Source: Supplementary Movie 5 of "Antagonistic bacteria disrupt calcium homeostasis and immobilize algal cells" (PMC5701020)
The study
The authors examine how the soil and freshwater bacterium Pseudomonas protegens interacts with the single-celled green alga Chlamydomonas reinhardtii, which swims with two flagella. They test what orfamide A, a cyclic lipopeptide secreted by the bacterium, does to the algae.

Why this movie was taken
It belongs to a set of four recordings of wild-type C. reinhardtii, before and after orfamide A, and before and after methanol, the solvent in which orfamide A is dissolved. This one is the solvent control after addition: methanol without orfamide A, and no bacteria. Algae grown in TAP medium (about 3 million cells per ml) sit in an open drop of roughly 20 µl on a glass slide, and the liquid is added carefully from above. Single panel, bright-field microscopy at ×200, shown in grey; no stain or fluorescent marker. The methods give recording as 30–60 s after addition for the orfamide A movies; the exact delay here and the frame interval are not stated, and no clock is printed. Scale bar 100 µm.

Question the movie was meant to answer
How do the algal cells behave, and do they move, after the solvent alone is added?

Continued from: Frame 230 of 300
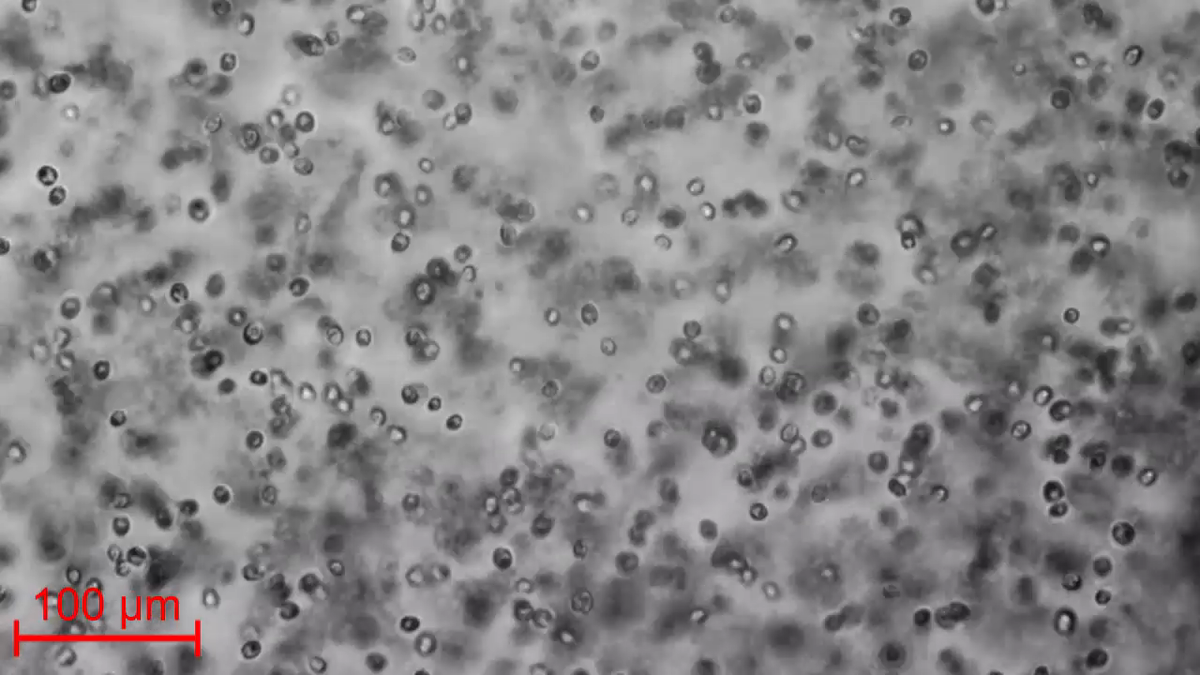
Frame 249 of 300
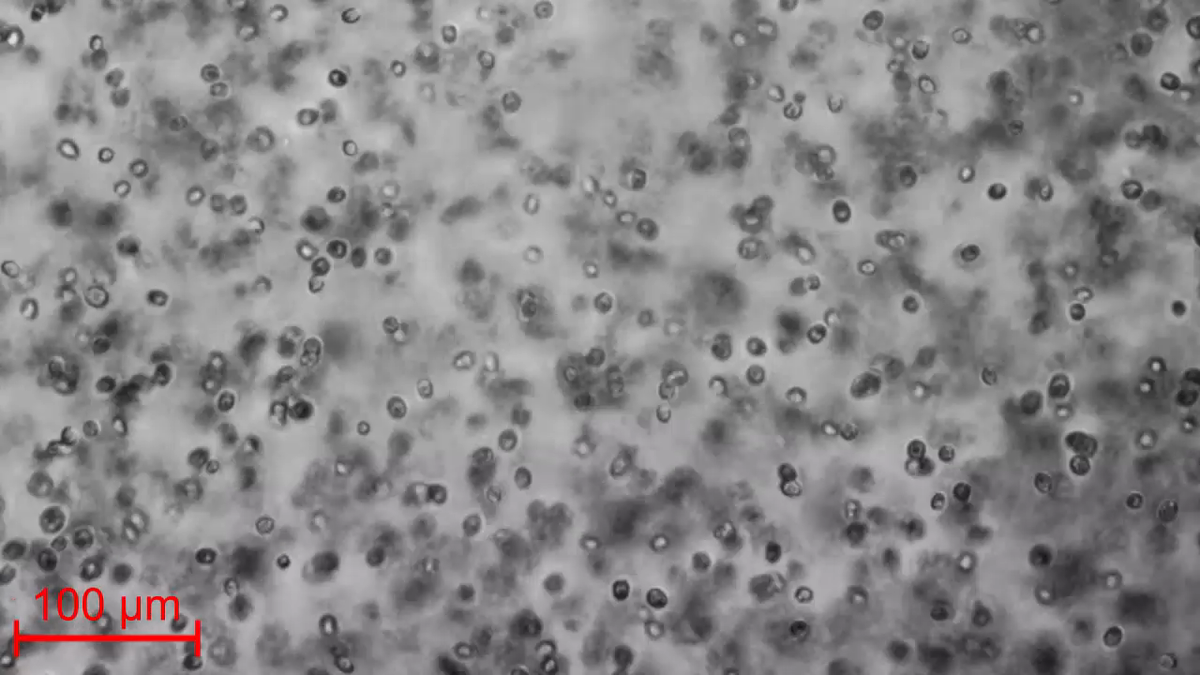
The algae keep swimming with no visible loss of pace. Focused cells still advance about 9 µm in the shortest steps, with close neighbours on almost unrelated headings, and the arrangement is replaced within about three frames. Methanol therefore still shows no delayed arrest of the population.

Midway through the interval, at frame 239, one out-of-focus feature on the left appears as a streak roughly 35 µm long and only about one cell wide, while cells around it stay round and sharp; it is absent one frame before and after. Most focused cells advance 7–11 µm over a short step, so a single cell smeared over 35 µm is unlikely. A chance row of deep-lying cells, drawn out by video compression, is more plausible, and the streak says nothing secure about speed.

Blurred cells are again densest toward the right and lower sides despite constant exchange, as throughout; drop thickness or a light response could cause it. Focused bodies remain compact, without evident lysis.

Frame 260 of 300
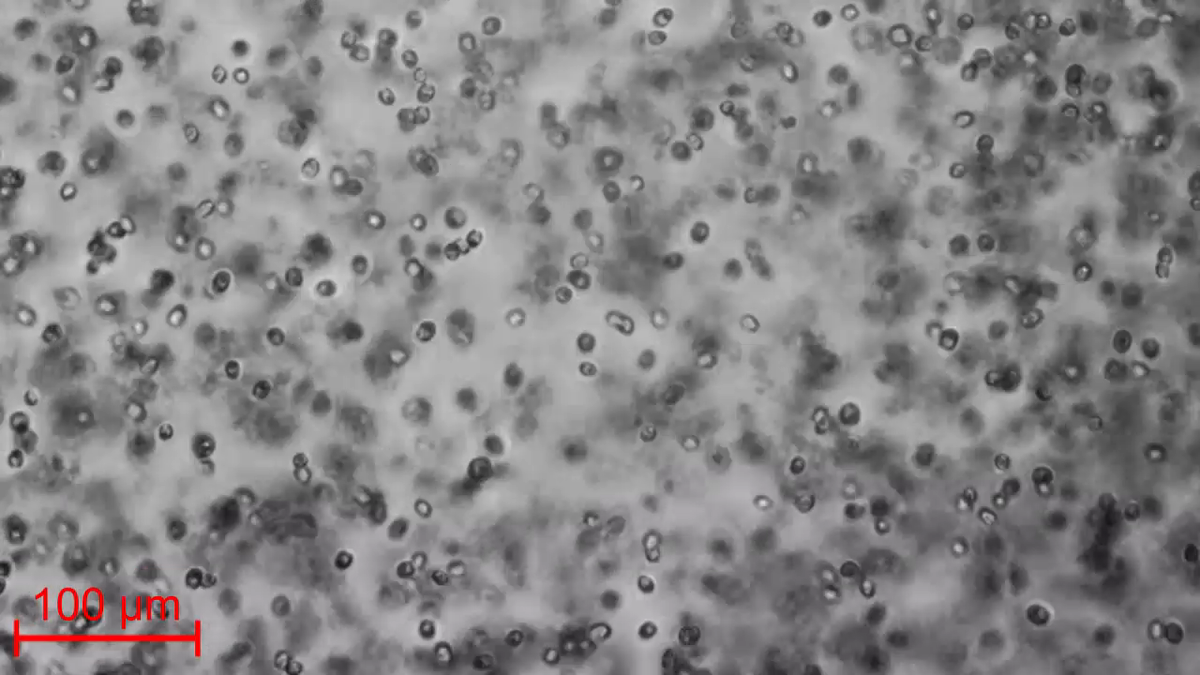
The algae go on swimming at no obviously lower pace. In-focus cells are exchanged within about two frames, and the single step from frame 255 to 256, one of the longer ones, gives me no secure matches, but over the shortest steps focused cells still advance about 9 µm. Methanol still produces no delayed arrest, so flagella probably remain attached and beating in most of the population.

Headings lean one way more than before: nearly half of close neighbours now point much the same way and a quarter oppose each other, with an average shared shift of about 2.5 µm per short step. A weak current or a common response to light could add this, but neither would give the spread of paths that remains.

At frame 251 an out-of-focus band roughly 50 µm long lies among round, sharp cells on the left, and a broader band lies nearby two frames later. It is more likely several deep-lying cells lined up by chance than one fast cell. Blurred cells stay denser along the right side and the lower edge while individuals are exchanged. Focused bodies remain compact, without evident lysis.

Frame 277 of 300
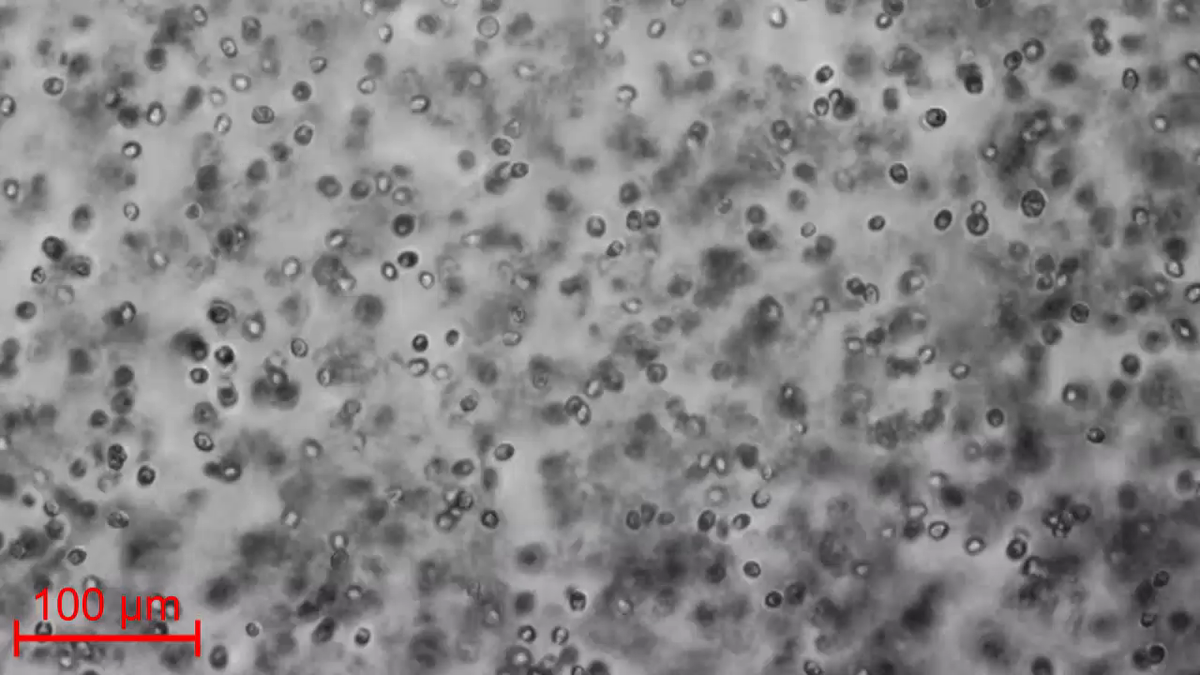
The algae keep swimming without visible slowing: the focused cells are exchanged between moments two or three frames apart, and over the shortest steps they still advance a little over 9 µm, with about a third of close neighbours headed opposite ways. Methanol has still produced no population-wide arrest this close to the end of the recording, as expected if most cells keep their flagella and the ATP-driven beat. A shared shift of about 2 µm per short step could be a weak current or a common heading.

Toward the lower right, several small bodies now sit tightly together in a cluster roughly 15–20 µm across. Chlamydomonas divides by multiple fission, so these could be daughters still held together after division, but I can't find the cluster in the frames just before, and a brief overlap of cells is at least as likely. Nothing here suggests that the solvent is making cells aggregate: other dense, blurred patches nearby dissolve and re-form just as quickly.

Blurred cells remain denser toward the right and lower sides despite this exchange. Focused bodies stay compact, without evident lysis.

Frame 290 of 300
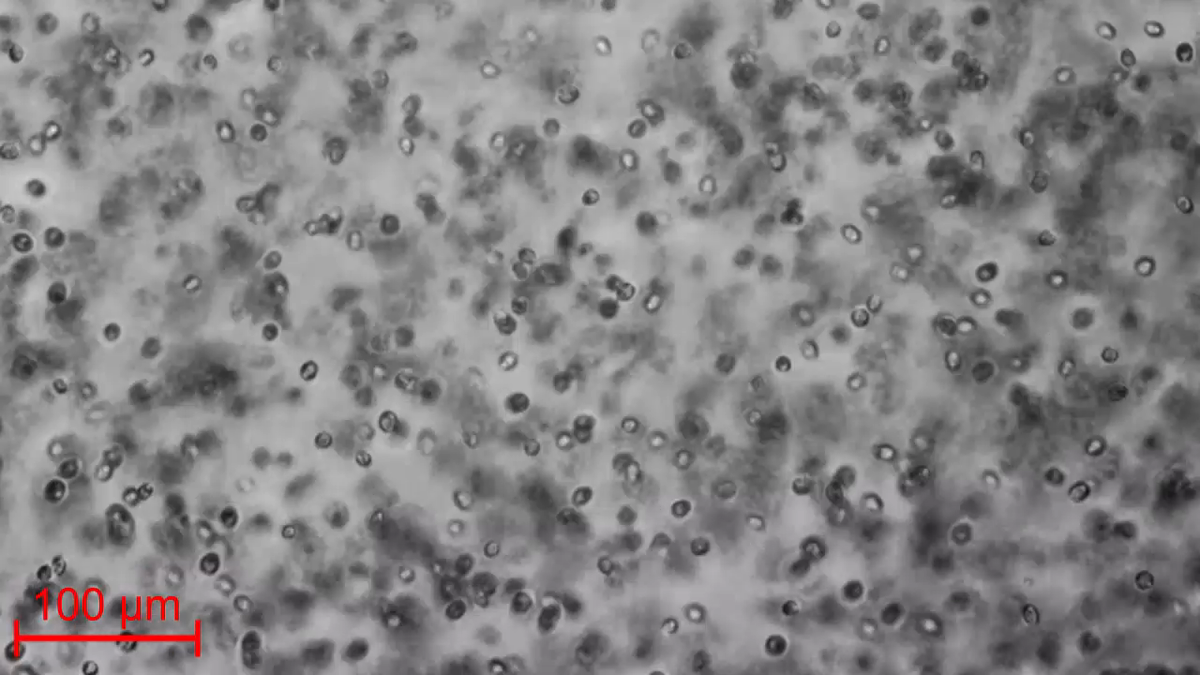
The algae are still swimming ten frames before the recording ends, with no visible slowing. Focused cells advance a little over 9 µm in the shortest steps and are exchanged within two or three frames. More than a third of close neighbours head roughly opposite ways, which separates swimming from a current that would carry them together. Methanol has therefore caused no population-wide arrest in this recording, which fits flagella that stay attached and beating.

The tight cluster toward the lower right can't be found again, so it could have been a passing overlap or a group of daughters carried out of focus. In the lower left, one oval body about 16 by 25 µm, with internal structure, now stands out among cells of roughly 10 µm. It could be a mother cell whose daughters are still inside its wall, or two cells overlapping. Since it appears only now, a swollen, solvent-damaged cell can't be strictly excluded, but its neighbours remain compact, without evident lysis.

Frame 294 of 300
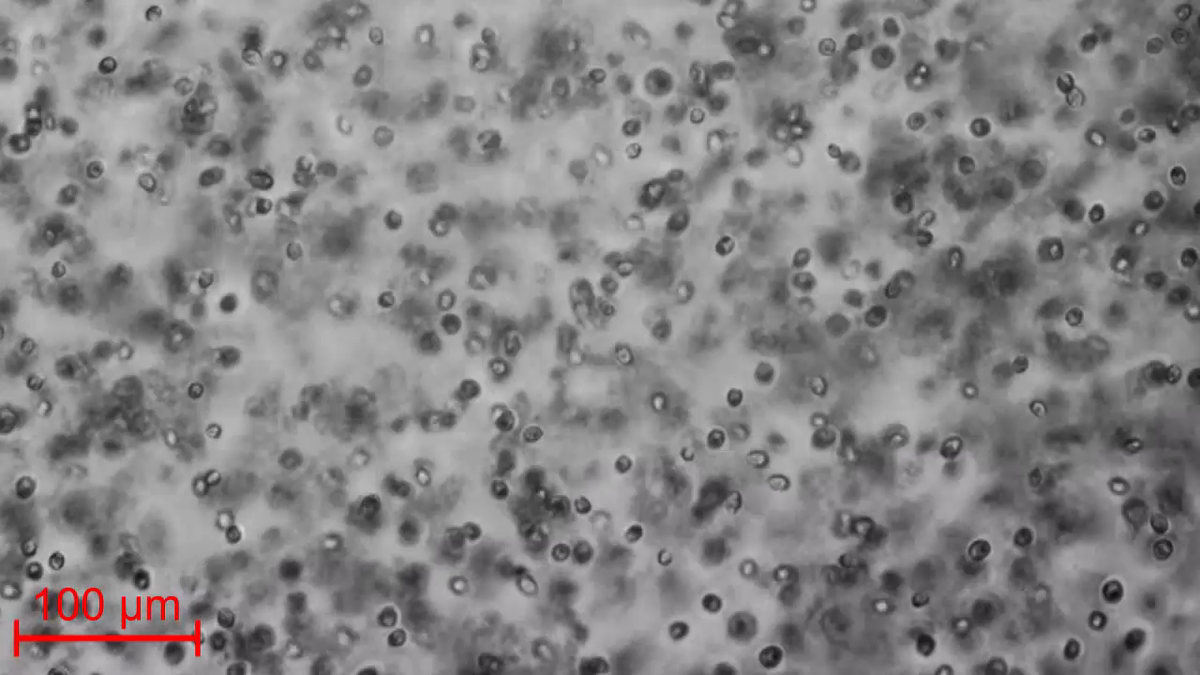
The algae are still swimming, and one pair shows it plainly. In the left part of the drop, two cells of similarly sharp focus, about 30 µm apart at frame 292, can be matched through the next two frames. One goes up the view by about 12 µm in total. The other goes down and to the left by about 27 µm, passing within roughly 20 µm of the first. Both keep their direction over the two steps; their second step is shorter because that interval is about half as long.

Flagella pulling each cell on its own heading would do this, and a uniform current would not. A small eddy could do it for one pair, but close neighbours oppose each other all over the view, about a third of them, so swimming is the better explanation.

The large oval body in the lower left can't be found one frame later, which favours overlapping cells, or a cell leaving focus, over a sign of solvent damage. Focused bodies remain compact, so methanol still causes no visible population-wide arrest or lysis.

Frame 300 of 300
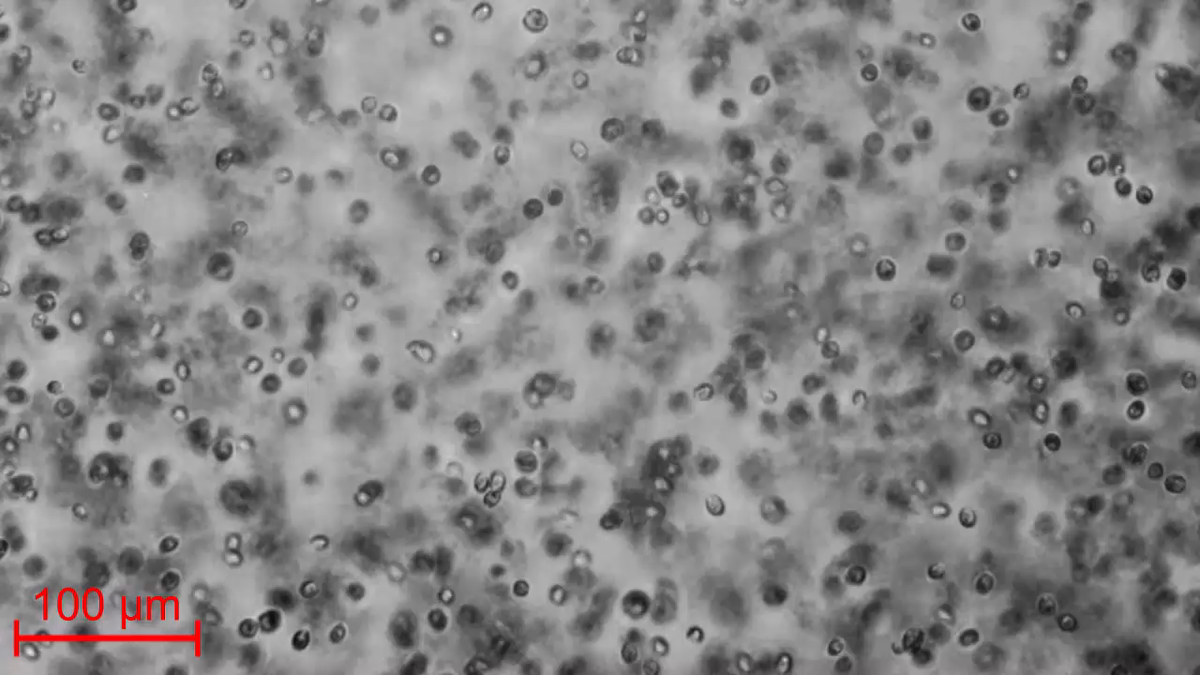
The algae are still swimming in the last frame, so this recording ends without the solvent having caused a population-wide arrest. In the right part of the drop, some neighbours share a shift over the final short step: two adjacent sharp cells, and tentatively two others to their left, each go about 8–10 µm up the view and slightly left. Others close by go sideways or downward over the same step. Nearly half of close neighbours in this short interval share a heading and a fifth oppose each other, with a common shift of about 2.5 µm, so a weak current or a common heading may add to the swimming.

Overall, the algae keep compact bodies, don't collect in a motionless layer and don't visibly lyse, and their steps are as long now as at the start. That fits flagella that stay attached and beating after methanol, and gives no sign that solvent or liquid addition alone would explain an arrest with orfamide A. Flagella were never resolved, so their beat is inferred from the independent paths, and a small non-swimming minority could be hidden among the blurred cells.

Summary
*Chlamydomonas* normally pulls itself through water with two flagella, whose beat is driven by ATP-powered dynein. Lost or stopped flagella would leave cells drifting or slowly sinking. After methanol was added, the algae were compact and spread through the drop (frame 1), and they swam from the first frames to the last. The recording's frames are unevenly spaced, every third interval being about half as long. Over these short steps focused cells advanced about 9 µm (the middle half 7–11 µm), and this did not fall: about 9.0 µm in the first fifty frames and 9.4 µm in the last fifty. Over the longer steps they advanced about twice as far, nearly straight.

Close neighbours held almost unrelated headings, about a third of them roughly opposed. Two cells approached head-on, overlapped at frame 199 and separated at frame 200, and another pair moved in different directions at frames 292–294. The average shift shared by all cells was only about 1.3 µm per short step, reaching about 2.5 µm late on (frames 250–260 and 295–300). Early clumps proved mostly to be passing overlaps. Focused cells stayed compact, without evident lysis or a motionless layer. The view became steadily more crowded. No true times are known, because neither the frame interval nor the exact delay is stated.

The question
The movie answers this well for the cells in focus: after the solvent alone they keep swimming, with no arrest and no visible slowing. Independent headings, steady straight paths and similar step lengths point to self-propulsion. In the companion movie before methanol, short steps were much alike (median about 8–9 µm). In the companion movie after orfamide A, every matched cell moved less than 2 µm per frame and the field drifted only about 0.1–0.3 µm per frame, so if its frames are similarly spaced, liquid addition and flow in such a drop do not by themselves produce the motion seen here. Methanol therefore doesn't explain the arrest in that movie. In other work orfamide A disturbs cytosolic calcium and makes the algae shed their flagella within about a minute (PMC11009677). Limits remain: flagella aren't resolved and true speed is unknown. About one matched cell in twenty moved less than 3 µm in a short step, so a small non-swimming minority, or one hidden among blurred cells, could be missed.

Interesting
First, the view becomes more crowded: cells shadow about 30% of it in the first ten frames and 51% in the last ten, always most densely toward the right and lower sides. A lower-side lean is present before methanol too, without the rise. Cells could be attracted by the microscope light, or gathered by settling or convection. I'm sure of the crowding, unsure of the cause. Red illumination, a sealed chamber and a phototaxis mutant would separate these.

Second, the small shared shift grows late in the movie. A weak current from evaporation or a common heading toward light could give it. I'm fairly sure of the shift, unsure of its source. Tracer beads, deflagellated cells and a sealed drop would measure the current.

Third, larger bodies appear, including one about 16 by 25 µm at frame 290. The very dark one at frame 199 was two swimmers crossing, so overlap is the first explanation to test; mother cells holding daughters remain possible. Focus stacks and a cell-wall or DNA stain in a diluted sample could tell them apart.

